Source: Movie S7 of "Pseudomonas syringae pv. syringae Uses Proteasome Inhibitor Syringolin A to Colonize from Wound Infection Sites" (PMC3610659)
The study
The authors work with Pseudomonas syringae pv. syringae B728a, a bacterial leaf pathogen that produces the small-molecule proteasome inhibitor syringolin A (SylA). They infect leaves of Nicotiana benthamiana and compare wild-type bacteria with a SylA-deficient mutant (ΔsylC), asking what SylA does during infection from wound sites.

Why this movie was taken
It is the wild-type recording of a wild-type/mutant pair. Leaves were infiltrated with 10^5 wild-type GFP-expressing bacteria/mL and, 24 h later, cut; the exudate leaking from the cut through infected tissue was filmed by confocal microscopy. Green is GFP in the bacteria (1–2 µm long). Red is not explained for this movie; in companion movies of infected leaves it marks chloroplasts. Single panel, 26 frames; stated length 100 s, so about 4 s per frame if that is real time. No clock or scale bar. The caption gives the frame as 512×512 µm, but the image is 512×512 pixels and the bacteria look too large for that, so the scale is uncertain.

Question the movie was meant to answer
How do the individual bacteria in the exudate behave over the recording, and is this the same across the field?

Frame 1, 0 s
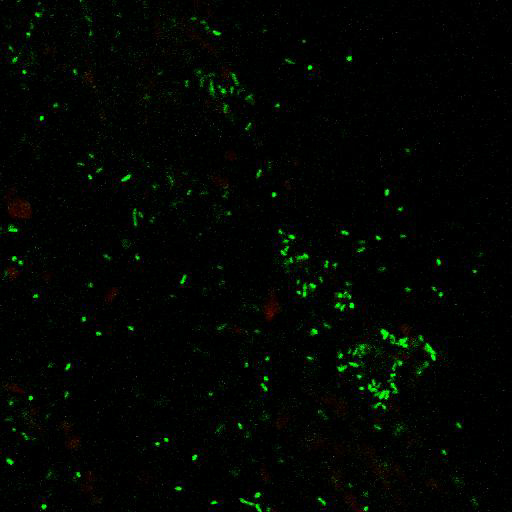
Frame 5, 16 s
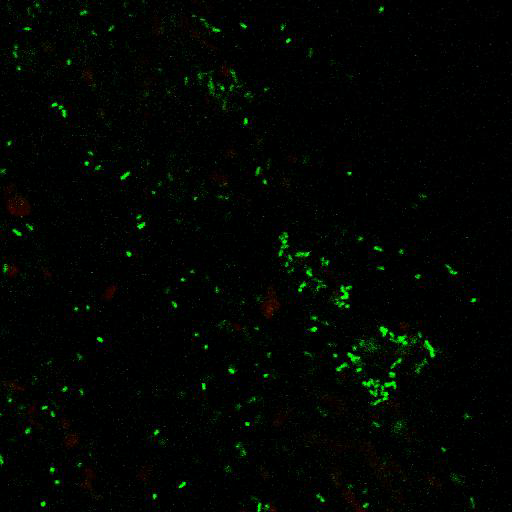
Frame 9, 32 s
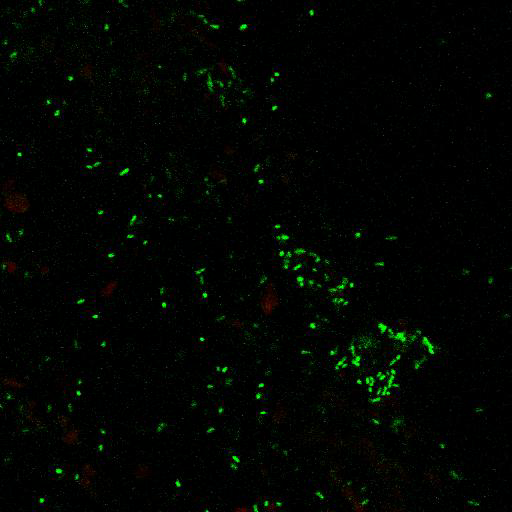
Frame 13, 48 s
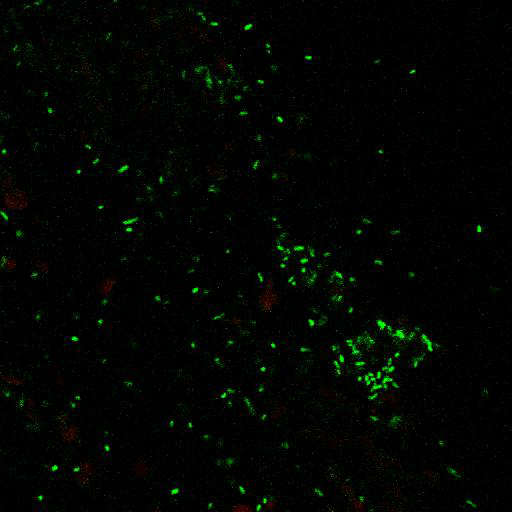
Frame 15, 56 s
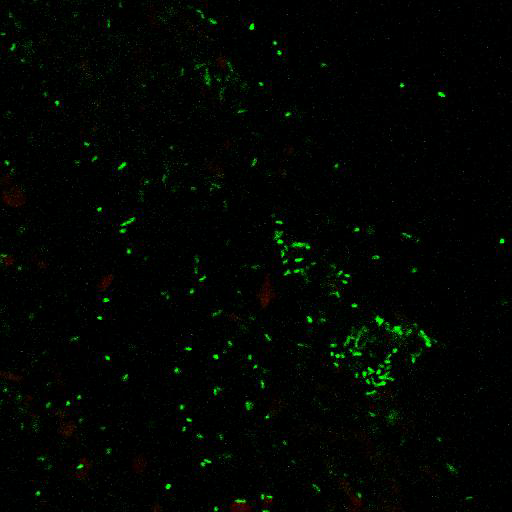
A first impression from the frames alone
Free wild-type cells wander like passive particles in a fluid that seems thin, so swimming looks switched off rather than blocked. Frames: most scattered cells can be matched after 4 s with steps of about a body length, and they turn as they go. Knowledge: thermal diffusion alone should move a 1-2 µm rod by roughly one to two body lengths in 4 s in water. Inference: if the timing is real, the exudate near these cells is not much more viscous than water, so thick fluid is a poor explanation for the lack of fast swimming. The cells may lack flagella, have idle motors, be short of oxygen or energy, or be dead but still fluorescent. The same strain swims in the companion hanging-drop movie, so exudate or in-leaf physiology may suppress motility.

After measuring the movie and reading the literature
Leaf bacteria called motile mostly drift randomly
In one movie of fluid leaking from an infected leaf, the loose wild-type bacteria that could be followed jiggle and turn at random, as passive particles would, although the paper scores such cells as motile; why they do not visibly swim is untested.

The question is whether loose wild-type bacteria in leaf exudate swim. The source paper says they do, scoring 57% as motile against 2% for the ΔsylC mutant. First the limits: no proven swimmer was run through my tracker, no killed or flagella-less cells were filmed, and clock and scale are unverified.

Within those limits, the first reader's observation holds. In the lower-left field 70 of 78 tracks of at least five frames move, and 81% of free cells link to the next frame against 22% by chance. Typical steps are about half a body length. Spread grows linearly with time (exponent 1.07, CI 0.97-1.17); one step does not predict the next; step sizes are Gaussian; steps do not follow the long axis. Cells hardly move together. This is how diffusing particles behave.

Small departures exist: a weak velocity correlation at three frames, slight mean drift, and weak sharing of motion between near neighbours. At the right edge cells move outward together, probably carried by fluid, but some direction remains after flow is subtracted.

A rod's wandering and turning should be linked by its length alone. One detector agrees with a passive rod (0.24 measured, 0.22 predicted), but another gave 0.38, which would allow some active motion. Fast swimming in the followed cells is limited to about 1 µm/s if nominal timing is right, but long tracks favour slow cells, and 67 of 933 detections linked to nothing.

The culture movies look streaky by eye, but my image-correlation and shape measures cannot prove swimming there. So 'stopped swimming since culture' is not shown. Colony-edge cells in S5 look random only after drift is removed.

The interpretation is partly right. Passive motion is the best reading, about 72%. 'Thin as water' is too strong: nominal diffusion is 4-9 times slower than in water. 'Switched off' is untested; death, oxygen loss, light, cutting shock or idle flagella remain open. One paper cites higher motility gene activity in leaves than in liquid medium, against simple gene shutdown.

What matters is the scoring. Figure 9C marks scattered cells as motile, including a single free mutant cell. A displaced cell need not be swimming, so the contrast may partly reflect release from a matrix. I found no paper saying so. Fast filming beside killed and flagella-less cells would settle it.

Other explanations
1. Weak active motion (slow motors, wiggling near a wall), below about 1 µm/s. Not excluded; the 0.38 orientation value favours it slightly. About 13%.
2. Fast swimming hidden by 4 s sampling or by linking. For: tracks select slow cells, 22% chance links could absorb a fast cell, and 67 of 933 detections are unlinked. Against: only 15 of 517 detections at intensity 100 or more are unlinked, and followed cells are slow. About 10%.
3. Collective flow. Not the main field (0.013), but at least part of the right edge; there flow subtraction leaves 0.22±0.06, so directed cells are possible.
4. Drift or tracking artefact. Rejected: static cells saturate near 1 px² and null links are few. About 5% left for rivals 3 and 4 in the main field.
If passive, causes not separated: regulated loss of swimming, oxygen shortage, light or cutting shock, dead but fluorescent cells, idle flagella, loss in preparation.

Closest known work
PMC3610659 (source, opened) is nearest: same cells, called motile, no diffusion test. What is left as new is the measurement that the followed free cells move as diffusing particles would.
PMC7877591 (opened, passages): B728a raises flagellar and motility genes on surfaces, and cites an earlier transcriptome for higher motility and chemotaxis genes on leaf surfaces and in apoplast than in liquid medium. This counts against simple gene shutdown; it does not measure swimming in exudate.
PMC3562829 (that transcriptome): tried, not in the open collection, not read.
Abstract only: PMC3602303 (warmth suppresses P. syringae swimming), PMC9069135 (suspended non-motile cells show Brownian motion; other organism), PMC5654926 (light inhibits B728a swarming).
No search result reported diffusive P. syringae in leaf exudate; the search covers titles and abstracts only.

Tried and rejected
Culture control: S1 and S2 lose image correlation within a frame (0.02). I no longer count this as proof of swimming: diffusion by a few pixels would also lower it, and S7's 0.51 includes static cells. Object aspect ratio does not discriminate either: 90th percentile 3.2 in S1 but 3.3 in the mostly static S8. Only long curved streaks seen by eye in S1 remain.
Rows of dots in frames 1-4 as multiple exposures of one swimmer: rejected by eye, they persist as separate cells.
S5 edge as directed swimming: velocity correlation 0.19, exponent 1.32-1.42 raw; correlation -0.005 after subtracting shared drift. The subtraction includes each cell's own steps, so it biases downward.
S3 as swimming control: null links 41%, steps near the gate.
S8: velocity correlation -0.19, exponent 0.62, colony-edge cells included.
One script gave no output and was rerun smaller.

